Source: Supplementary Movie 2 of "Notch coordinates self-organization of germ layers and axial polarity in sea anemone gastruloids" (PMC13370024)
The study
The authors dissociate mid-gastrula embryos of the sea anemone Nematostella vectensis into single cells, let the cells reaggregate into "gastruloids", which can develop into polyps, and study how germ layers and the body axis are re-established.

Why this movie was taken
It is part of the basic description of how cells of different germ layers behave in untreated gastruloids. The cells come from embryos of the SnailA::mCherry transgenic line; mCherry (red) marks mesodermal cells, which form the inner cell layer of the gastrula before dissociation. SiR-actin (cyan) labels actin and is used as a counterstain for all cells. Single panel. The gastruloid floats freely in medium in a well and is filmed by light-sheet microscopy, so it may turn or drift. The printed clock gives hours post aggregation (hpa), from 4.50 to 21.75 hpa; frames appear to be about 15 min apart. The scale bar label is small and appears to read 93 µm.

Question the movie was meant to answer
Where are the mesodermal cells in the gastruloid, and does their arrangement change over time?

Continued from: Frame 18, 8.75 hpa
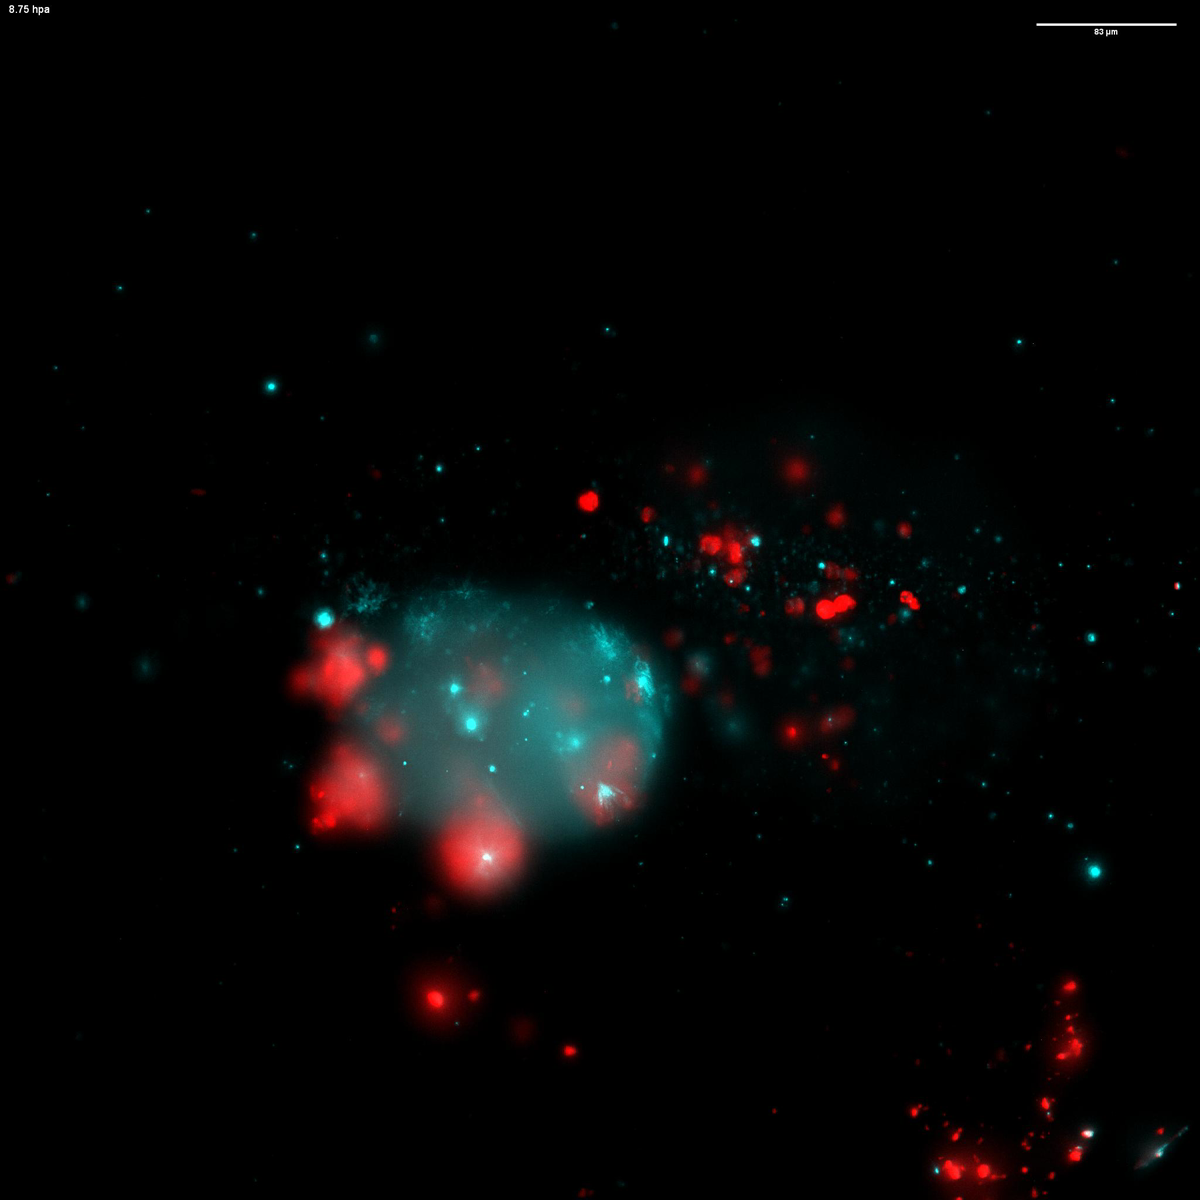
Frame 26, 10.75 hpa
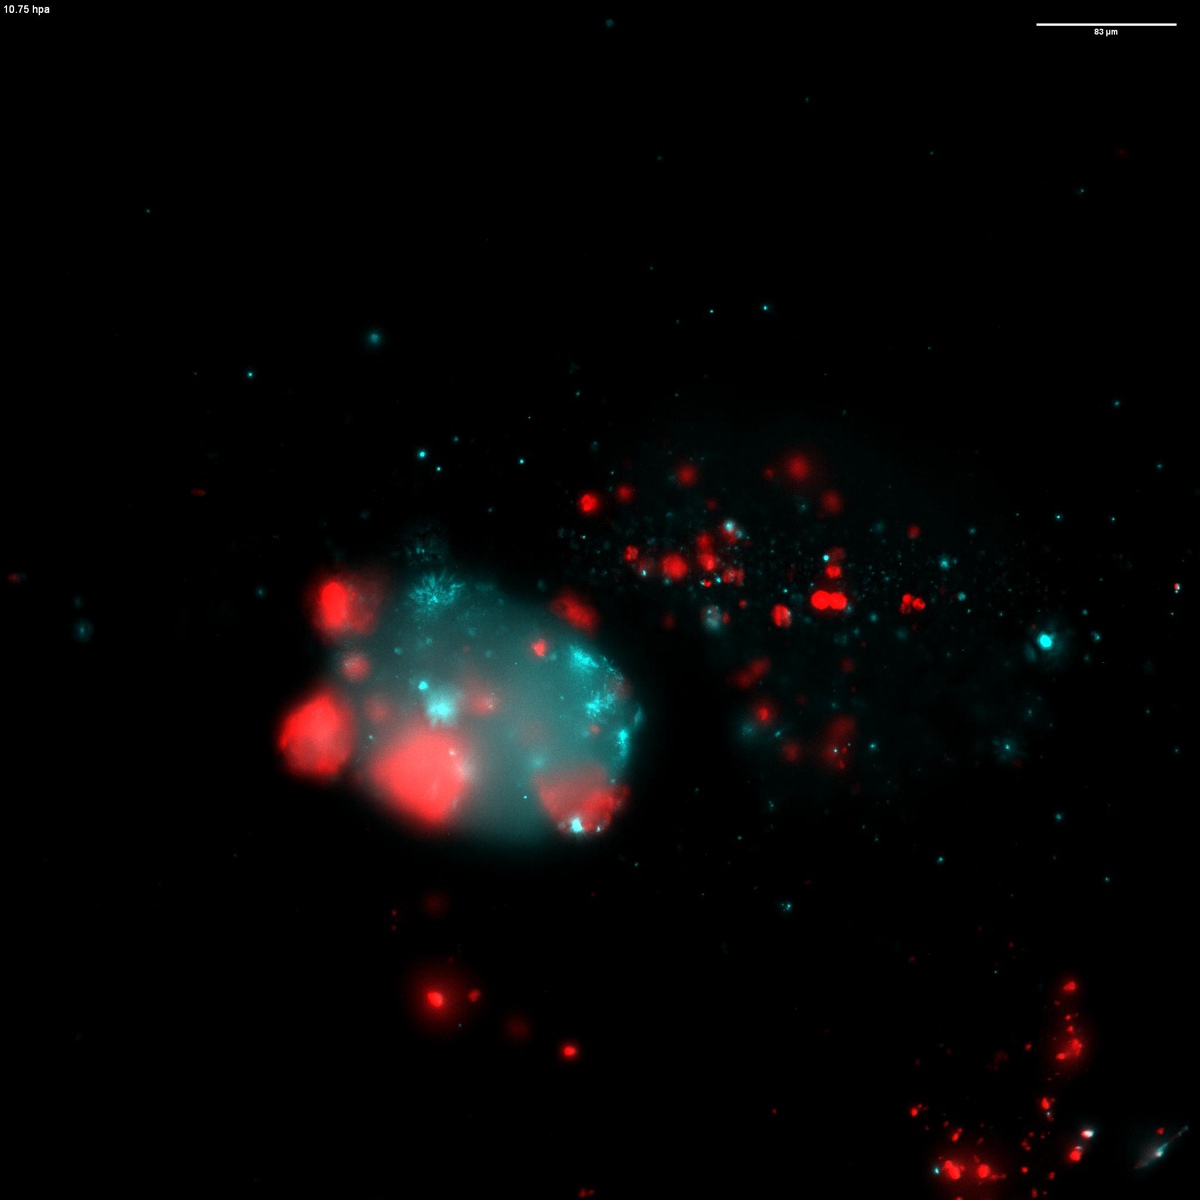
One mesodermal cluster has become nearly flush with the gastruloid, which may be the first sign of enclosure by the mCherry-negative cells. It still bulges at 9.75 hpa, but by 10.00 to 10.25 hpa most of it lies within the body's outline, and by 10.75 hpa its mCherry-positive area is nearly twice that at 8.75 hpa. If this is sorting, mCherry-negative cells may be spreading around a cohesive cluster. However, much of the shift falls between two successive frames, the body also turns by roughly 15–20°, and the cluster's actin focus moves to its edge and then disappears. The cluster may therefore have rolled onto the near surface, so internalisation remains unproven.

Its mesodermal neighbour comes about 20 µm closer yet stays separate and still protrudes, as does the third cluster. Sorting is thus uneven and incomplete. A group at the far end, carrying its own star-like actin focus, comes to the margin. Another small mesodermal group appears at the opposite margin around 9.25 hpa and then travels with the body; it was either captured from loose cells nearby or turned into view. Patches with fine actin processes persist, suggesting long-lived surface specialisations.

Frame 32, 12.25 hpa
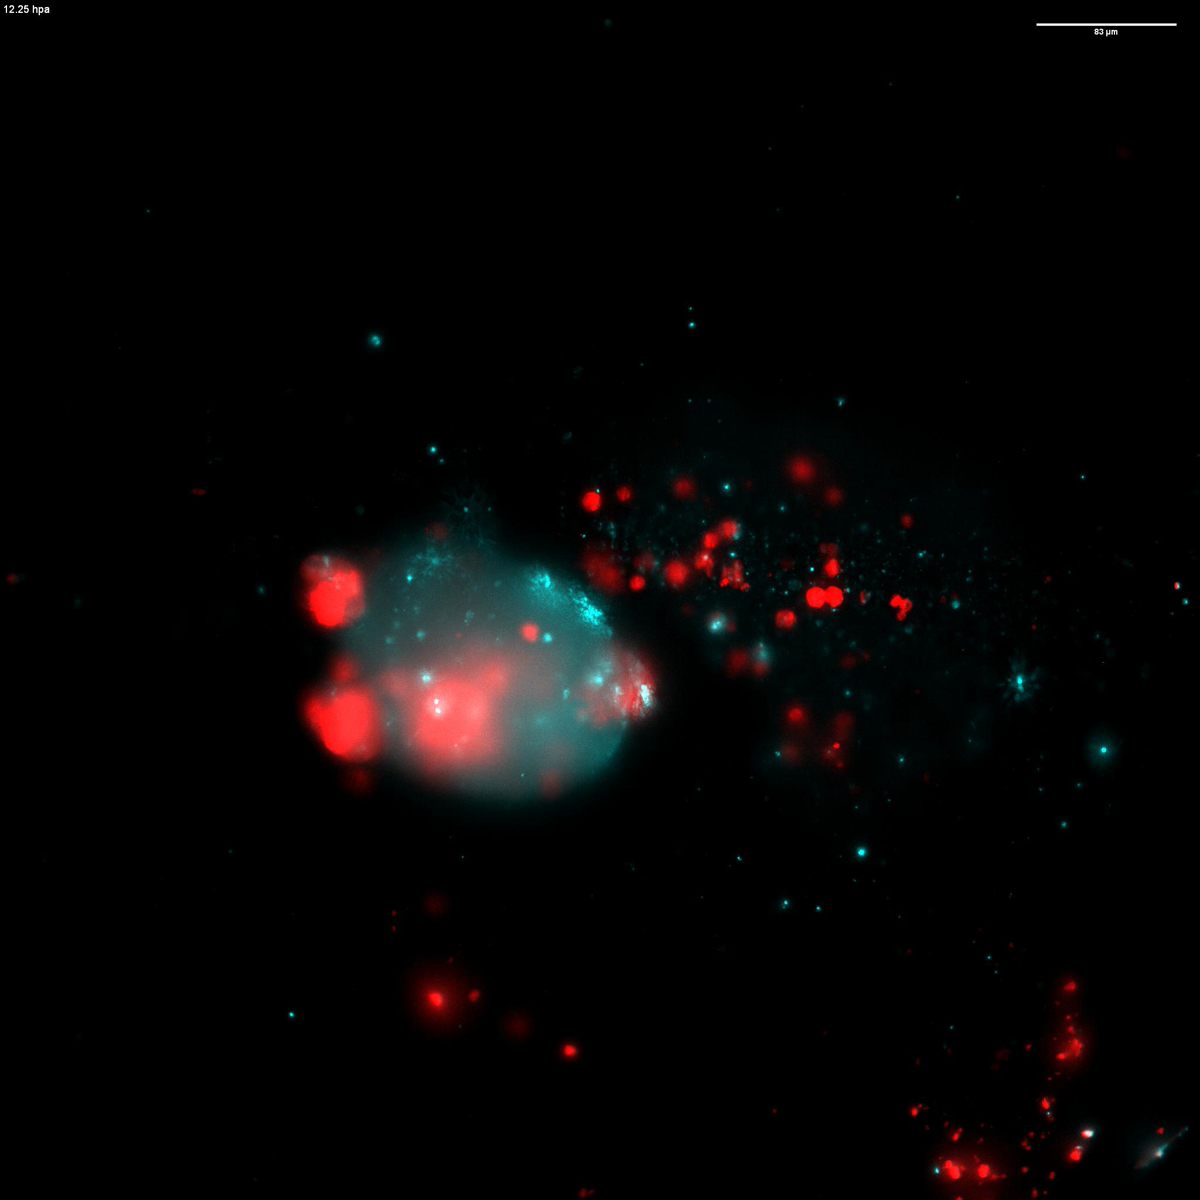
One large mesodermal cluster now seems to be sinking into the mCherry-negative tissue, the strongest sign yet of internalisation. It began nearly flush with the margin. By 12.25 hpa its signal is softer and broader, lies well within the outline, and is rimmed all round by mCherry-negative tissue. Sharp actin spots that had been beside it now overlie it, as expected if surface cells lie above a deeper cluster. Probably ectodermal cells are spreading over it, driven by stronger cohesion within the mesoderm or by active surface spreading. Most of this shift is gradual.

After 12.0 hpa, however, the mesodermal group at the opposite end and the neighbouring actin patches swing abruptly while the two protruding clusters barely move, suggesting a roll about the long axis. This adds apparent displacement, so depth remains unproven.

Those two clusters stay rounded, external and about equally far apart, so sorting is asynchronous. A small mesodermal group at the margin now lies just outside, either shed or never firmly attached.

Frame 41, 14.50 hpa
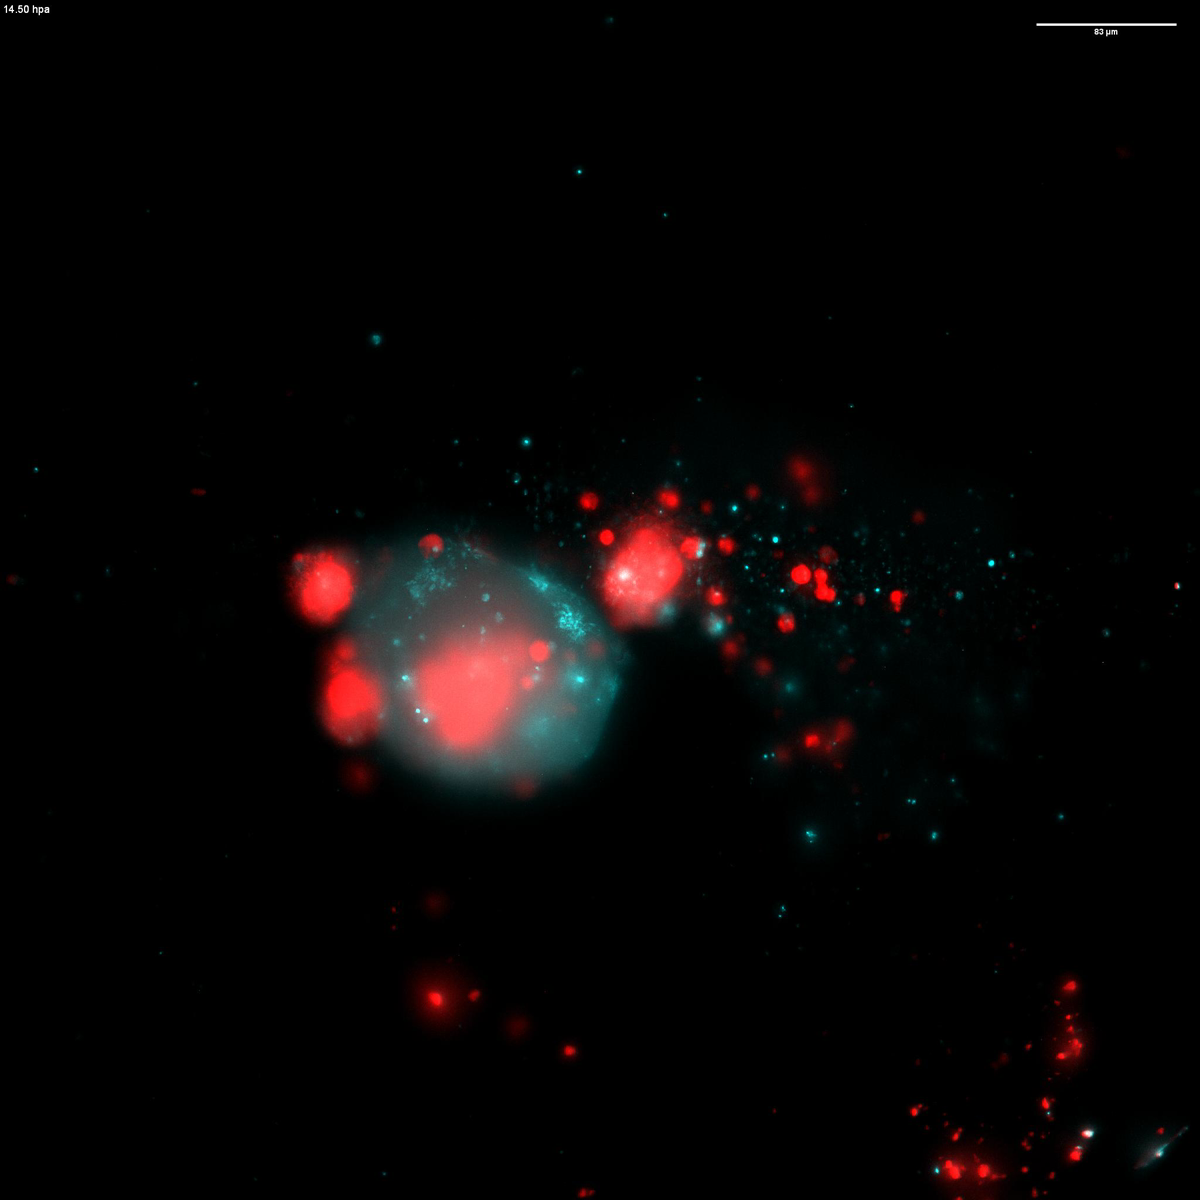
The gastruloid now carries one broad mesodermal mass within its outline while other clusters remain outside, so sorting is still uneven. The enclosed mass becomes brighter, more continuous and better defined, consistent with cohesive packing, though a change in focal depth could contribute. Surface actin spots that overlay its middle now lie near its edge. This relative shift suggests that they occupy a different depth, supporting enclosure without proving it.

The mesodermal group at the opposite end travels roughly 70–80 µm along the margin, mostly by 13.5 hpa, then protrudes as a ball with narrow apparent contact. The neighbouring actin patches barely follow, so a whole-body roll, suggested earlier, cannot explain this movement. Its own actin-rich face turns too, so the group is probably loosely attached, and may be rolling or detaching.

The two older external clusters move closer but stay separate. One narrows around 14.0 hpa, perhaps by turning or partial enclosure. The mCherry-negative body looks rounder, again favouring compaction.

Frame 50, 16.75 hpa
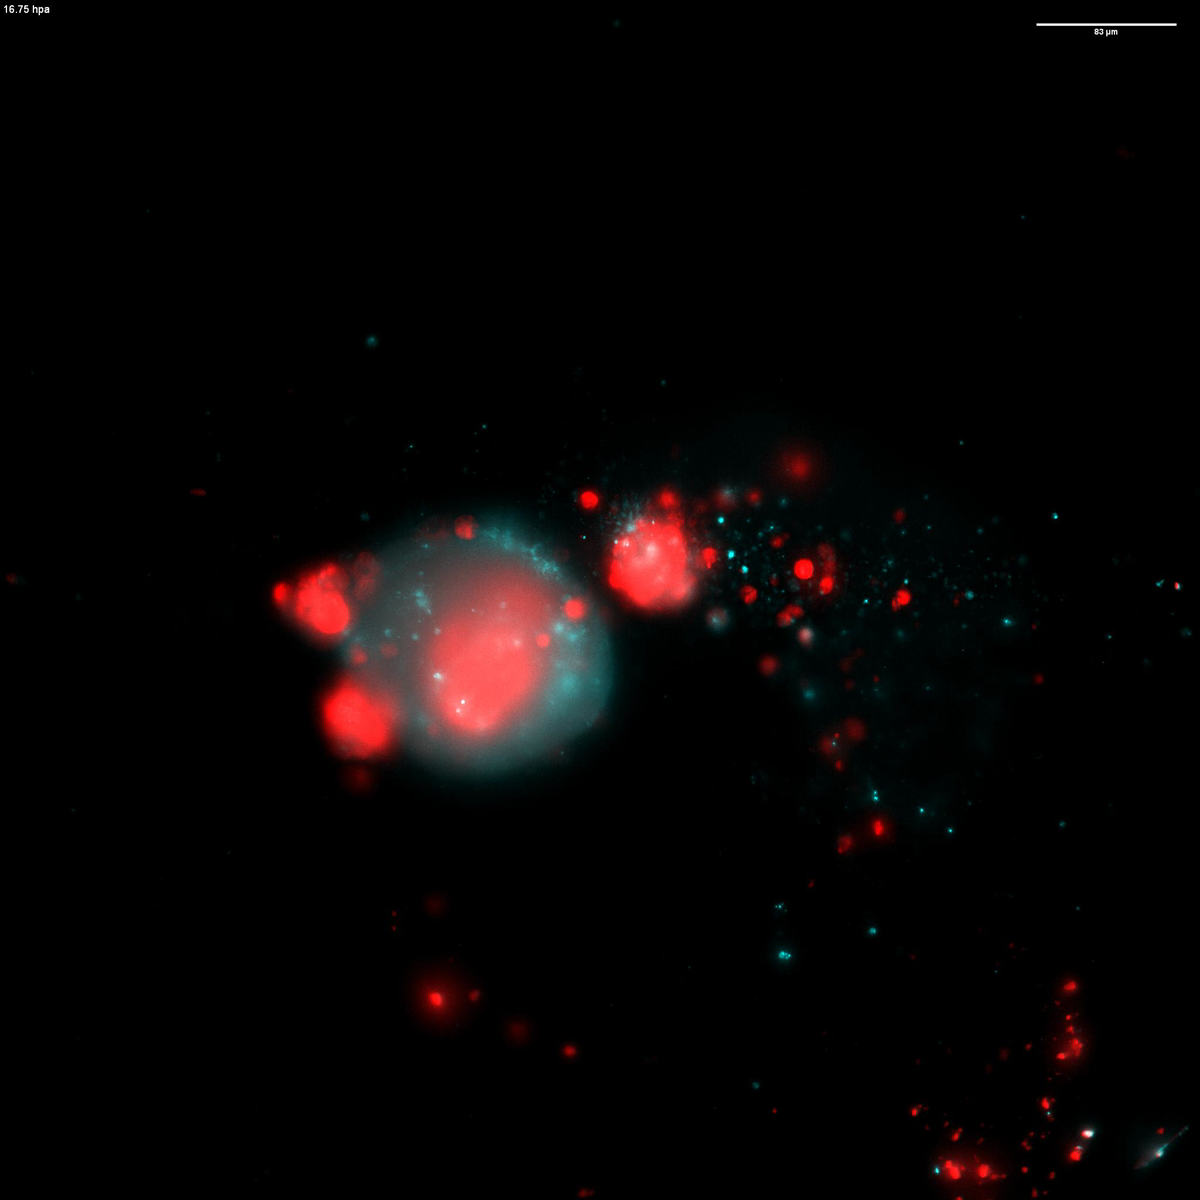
The enclosed mesoderm is extending through the gastruloid's interior rather than staying a compact ball. From about 15.5 hpa a softer mCherry signal spreads toward the opposite end, and by 16.75 hpa the mass is an elongated oval, still surrounded by mCherry-negative tissue. Enclosed cells may be spreading or brightening as they accumulate reporter, or deeper mesoderm may be coming into view as the body rolls. Paired actin spots that lay near the mass's edge now overlie its lower end, a second relative shift that supports a separate, shallower surface layer.

The mCherry-negative body loses its angular corner and becomes nearly round, as expected if its epithelium is smoothing and closing under tension. The loosely attached mesodermal ball now has a dark gap between it and the body, opening after about 16 hpa, so it has probably detached. The other two clusters remain outside and move slightly apart, so their earlier approach was not a merger. One becomes lobed, suggesting weakening cohesion or a turn. Some mesoderm may therefore be excluded rather than internalised.

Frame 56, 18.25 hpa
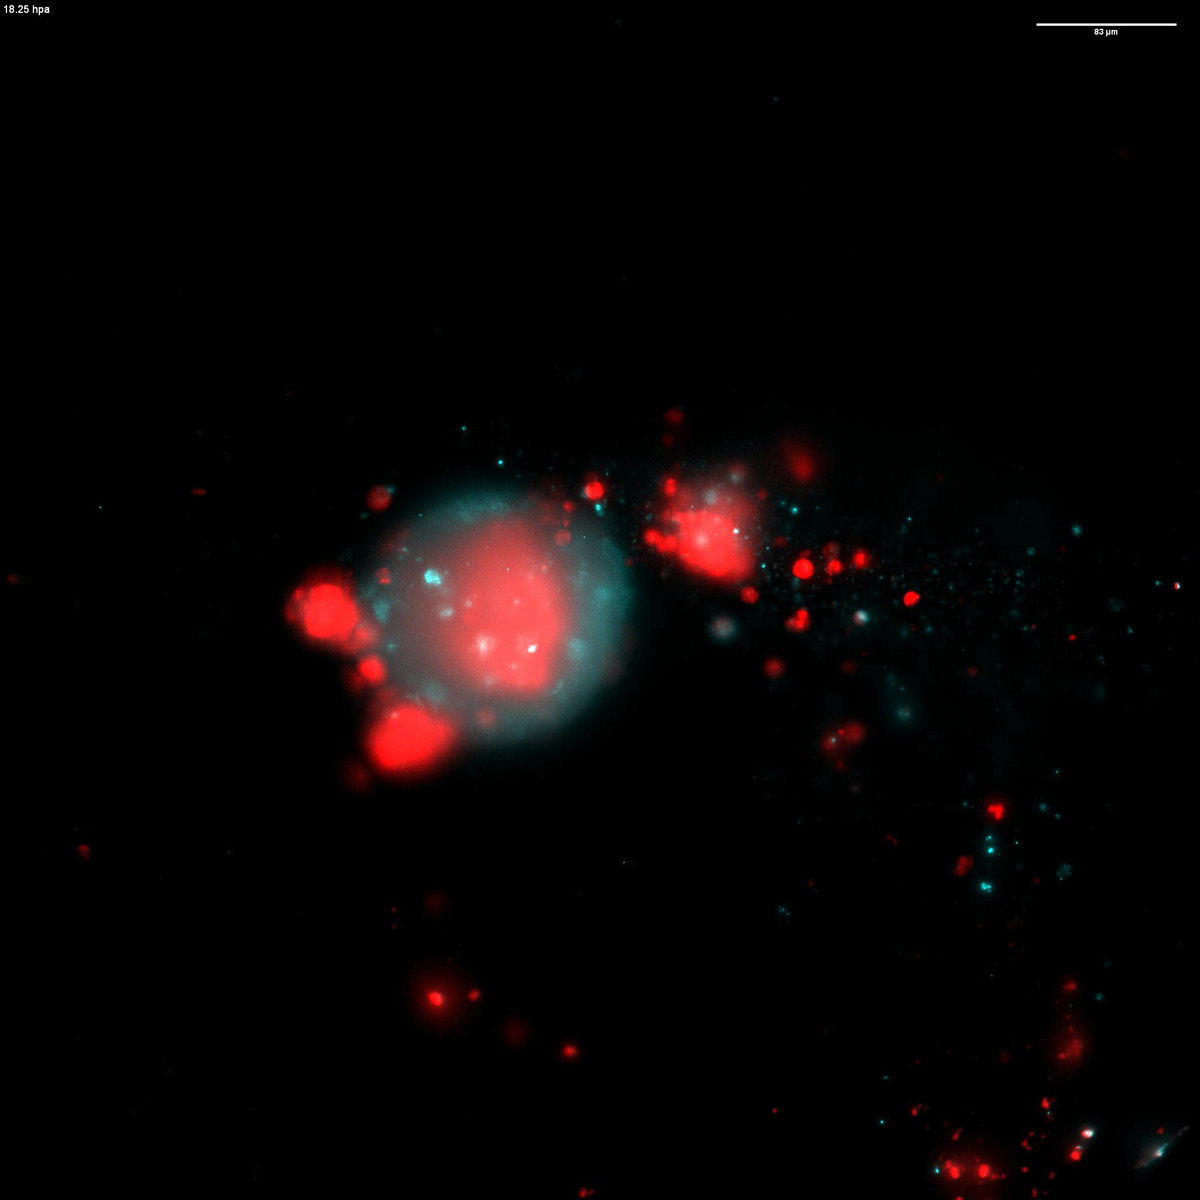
The gastruloid now keeps a stable inside-outside arrangement: a broad mesodermal mass fills much of the interior, with an mCherry-negative rim around it, probably ectodermal epithelium. The mass mainly turns with the body. The body and the two attached external clusters swing by about 15–20°, and the mass's long axis swings the same way by nearly 30°, so the inner tissue appears mechanically coupled to the outer one, with a small roll probably adding to its apparent turn. The mass also looks wider, with a soft-edged flank beside its denser core; enclosed cells may be spreading, or the turn may expose its broader side. A layer resembling that of the gastrula is plausible, but no cavity is resolved.

The two clusters remain outside, so sorting is still incomplete. The lobed one splits into two bulges and is compact again by 18.25 hpa, which weakens my earlier suggestion of failing cohesion and favours turning or transient reshaping. The detached ball drifts farther away, widening the gap, which confirms separation. By 18.25 hpa it looks looser and fuzzier, perhaps fragmenting or leaving focus.

